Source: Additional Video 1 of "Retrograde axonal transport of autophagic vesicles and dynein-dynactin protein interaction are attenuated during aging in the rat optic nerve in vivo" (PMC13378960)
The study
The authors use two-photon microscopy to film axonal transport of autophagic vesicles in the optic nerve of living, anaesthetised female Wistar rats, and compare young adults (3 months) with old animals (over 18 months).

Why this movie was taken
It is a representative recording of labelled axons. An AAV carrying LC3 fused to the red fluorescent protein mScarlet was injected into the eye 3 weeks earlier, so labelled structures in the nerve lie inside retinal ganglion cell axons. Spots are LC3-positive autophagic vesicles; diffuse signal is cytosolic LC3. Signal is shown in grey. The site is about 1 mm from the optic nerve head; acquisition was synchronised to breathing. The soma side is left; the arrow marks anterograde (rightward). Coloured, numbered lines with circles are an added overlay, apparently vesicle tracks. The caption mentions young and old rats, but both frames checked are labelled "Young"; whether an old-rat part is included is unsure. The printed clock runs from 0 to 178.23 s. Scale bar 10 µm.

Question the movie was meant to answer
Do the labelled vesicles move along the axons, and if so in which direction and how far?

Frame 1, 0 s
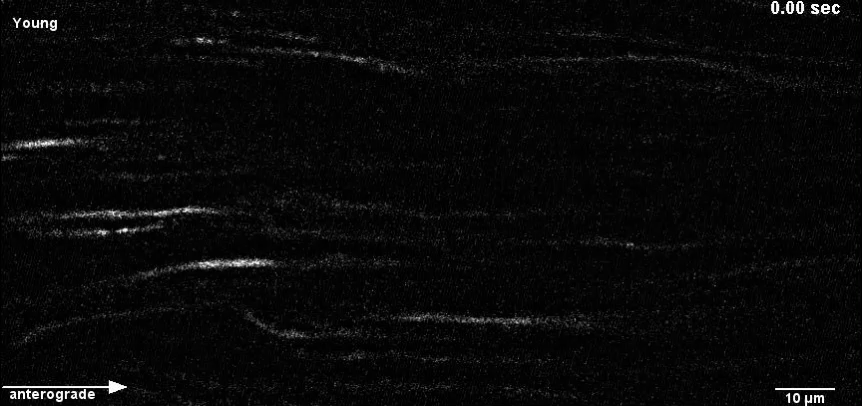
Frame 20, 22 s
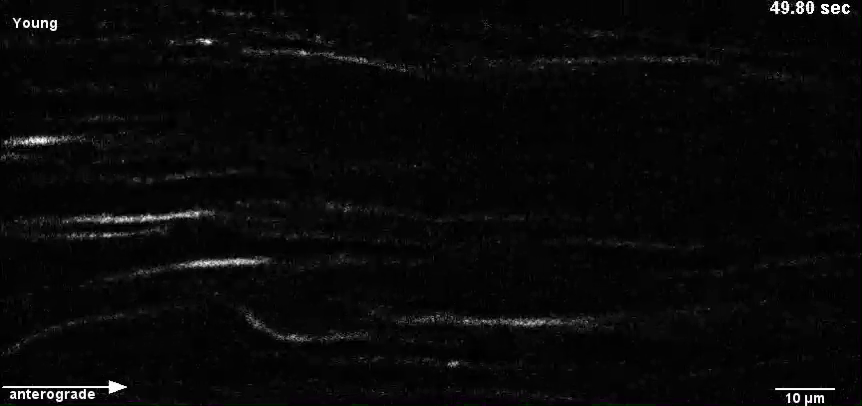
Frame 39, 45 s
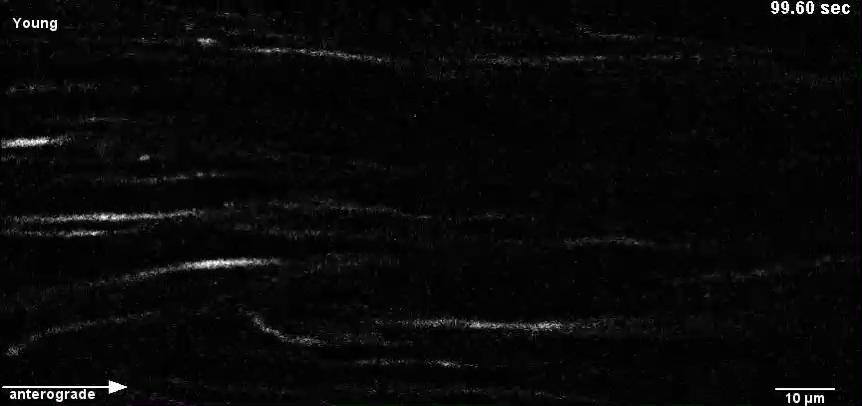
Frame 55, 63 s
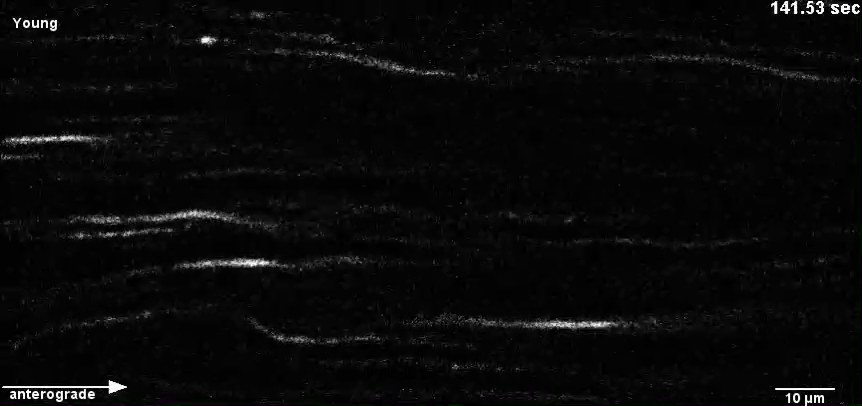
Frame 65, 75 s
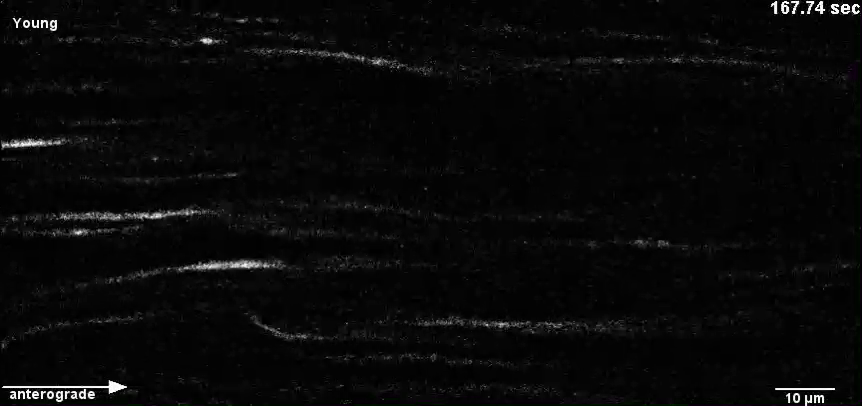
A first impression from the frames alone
Run direction seems to sort by axon: some axons show only outward LC3 spots, others mostly somaward ones. Seen: successive runs in the long upper axon, the thin distal axon and the dim lower axon were all outward. The runs of tracks 4 and 5 were somaward. Only the thin axon of track 3 clearly showed both directions. Known: autophagosomes in cultured neurons travel mainly somaward, so axons showing repeated outward runs are unexpected. Inference: direction could be set for a whole axon by activity, adaptor or kinase state, LC3 expression, or distance from terminals, and not independently for each vesicle. With few runs per axon, chance remains a real explanation.

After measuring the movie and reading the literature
Axon-by-axon traffic direction is suggestive, not shown
In one rat optic-nerve movie the readable autophagy vesicles in four of six nerve fibres with repeat runs all moved outward, but the field as a whole moved outward (14 of 18 runs by the movie's arrow), so sorting of direction by fibre cannot be told from chance.

The test that the claim needs came out against it. In 18 vesicle runs from 10 axons of one young optic nerve, 8 of 10 same-axon pairs moved the same way, but 6.3 would be expected by chance because 14 of the 18 runs went outward (P=0.18). Other ways of listing all the runs gave P=0.22 to 0.73. Leaving out the one mixed axon lowers P to about 0.05, but that removes the counter-example; leaving out the track-4 axon raises it to 0.63. Complete sorting would have reached 0.012, so partial sorting could still be missed.

The runs themselves are real. After registration, kymographs were searched for slanted lines against shuffled frames. The upper axon carries at least two outward vesicles and the thin distal axon three, with no inward signal above threshold. Inward spots added at half brightness were nearly always recovered there, and a separately compressed copy of the recording gave the same result. Of six axons with repeat runs, four were outward only, one inward only and one mixed. Even this is generous: the lower axon also has a slow inward streak and the track-4 axon a slow outward creep, both above threshold. Repeated somaward runs rest on the track-4 axon alone; track 5 has one clear run. Travel of 100-180 px against shifts of at most 4.5 px, and opposite runs in neighbouring axons, exclude drift for the main runs but not for slow streaks.

What would set an axon's direction is untested, and brightness does not separate the classes. The aged movie cannot help, because the filter missed one of the authors' own tracks.

The firmer oddity is the field. The paper reports about five somaward vesicles per outward one in young rats, yet this representative movie runs mostly outward by its own arrow. The authors' overlay shows two outward and three inward tracks and leaves out several outward runs. This field or animal may be unusual, as the published spread of 12 +/- 9 allows, or the orientation may be reversed, although arrow and caption agree. I cannot decide.

Fig. 1D pictures a young axon whose marked trails all lean one way, but the paper pools directions across axons. The nearest earlier study, from the same group, does so too. Mouse cortical axons show opposite movements of other organelles within one axon. I found no paper testing whether vesicles in one axon agree. Longer recordings of many axons, with independently recorded nerve orientation, would settle both questions.

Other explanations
1. Axon-level direction state. For: upper at least 2 of 2 and distal 3 of 3 outward, T4 2 of 2 inward (merged list). Against: not above chance, T3 mixed, T4 and lower have opposite streaks. Mean intensity does not separate classes (outward-only 12.6-44 grey levels, T4 23.6, T5 11.1). About 0.10.
2. Arrow or left-right orientation wrong. For: 14 of 18 outward versus published young means of 12 anterograde and 60.8 retrograde per mm; P below 1e-7 if runs were independent, which they may not be. Flipping gives 78% somaward, near the published 83-85%. Against: arrow, caption ('somatic side is toward the left') and Fig. 1D labels are consistent; speeds do not discriminate (outward 0.17-1.31, inward 0.31-1.03 um/s). About 0.15-0.2; compatible with the best explanation and irrelevant to the sorting test.
3. Unusually outward-rich animal or field. For: 12 +/- 9 SEM with n=5 implies uneven animals (one possible split is 48 and four of 3; others exist). Inference only, one field. Compatible with the best explanation.
4. Drift, breathing jitter, compression, focus creep. Against: opposite runs in neighbouring axons, travel of 100-180 px versus 4.5 px shift, agreement of a separate encoding. Below 0.05 for main runs; not excluded for slow streaks.
5. Two neighbouring axons merged in one path: possible for T4's outward creep and T3, which would weaken the counter-evidence to rival 1. Untested.

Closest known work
Nearest: PMC11134632 (opened, keyword passages): same group, nerve and label. 85% of moving vesicles retrograde; 12 +/- 9 anterograde and 61 +/- 12 retrograde per mm before crush. Same: both directions in vivo. Differs: directions pooled. Left as new: only the question whether vesicles in one axon agree in direction, which this movie does not answer.
PMC9718525 (opened, keyword passages): single mouse thalamocortical axons in vivo; RAB7 and LAMP1 organelles move equally often both ways, with opposite movements in one axon (NPY versus RAB7). Differs: other organelles, no test of axon-wise sorting in the passages read.
PMC6579510 (abstract only): zebrafish mitochondria keep direction after a pause; persistence of one organelle, not agreement among several.
PMC9768381, PMC5235353 (search openings only): retrograde autophagosome traffic.

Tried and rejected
Plain kymographs were too noisy for weak axons. The aged movie failed as a test because the filter missed a known track. First alignment of the second rendering was poor and was replaced by frame-by-frame alignment. Brightness as covariate and speed as an orientation test were uninformative. Lists that drop the mixed axon T3 (P=0.045 and 0.051) were not used because they remove the counter-example. Cannot be run here: re-imaging, more fields or animals, independent check of nerve orientation. Eight literature searches found no paper on within-axon agreement of autophagosome direction.

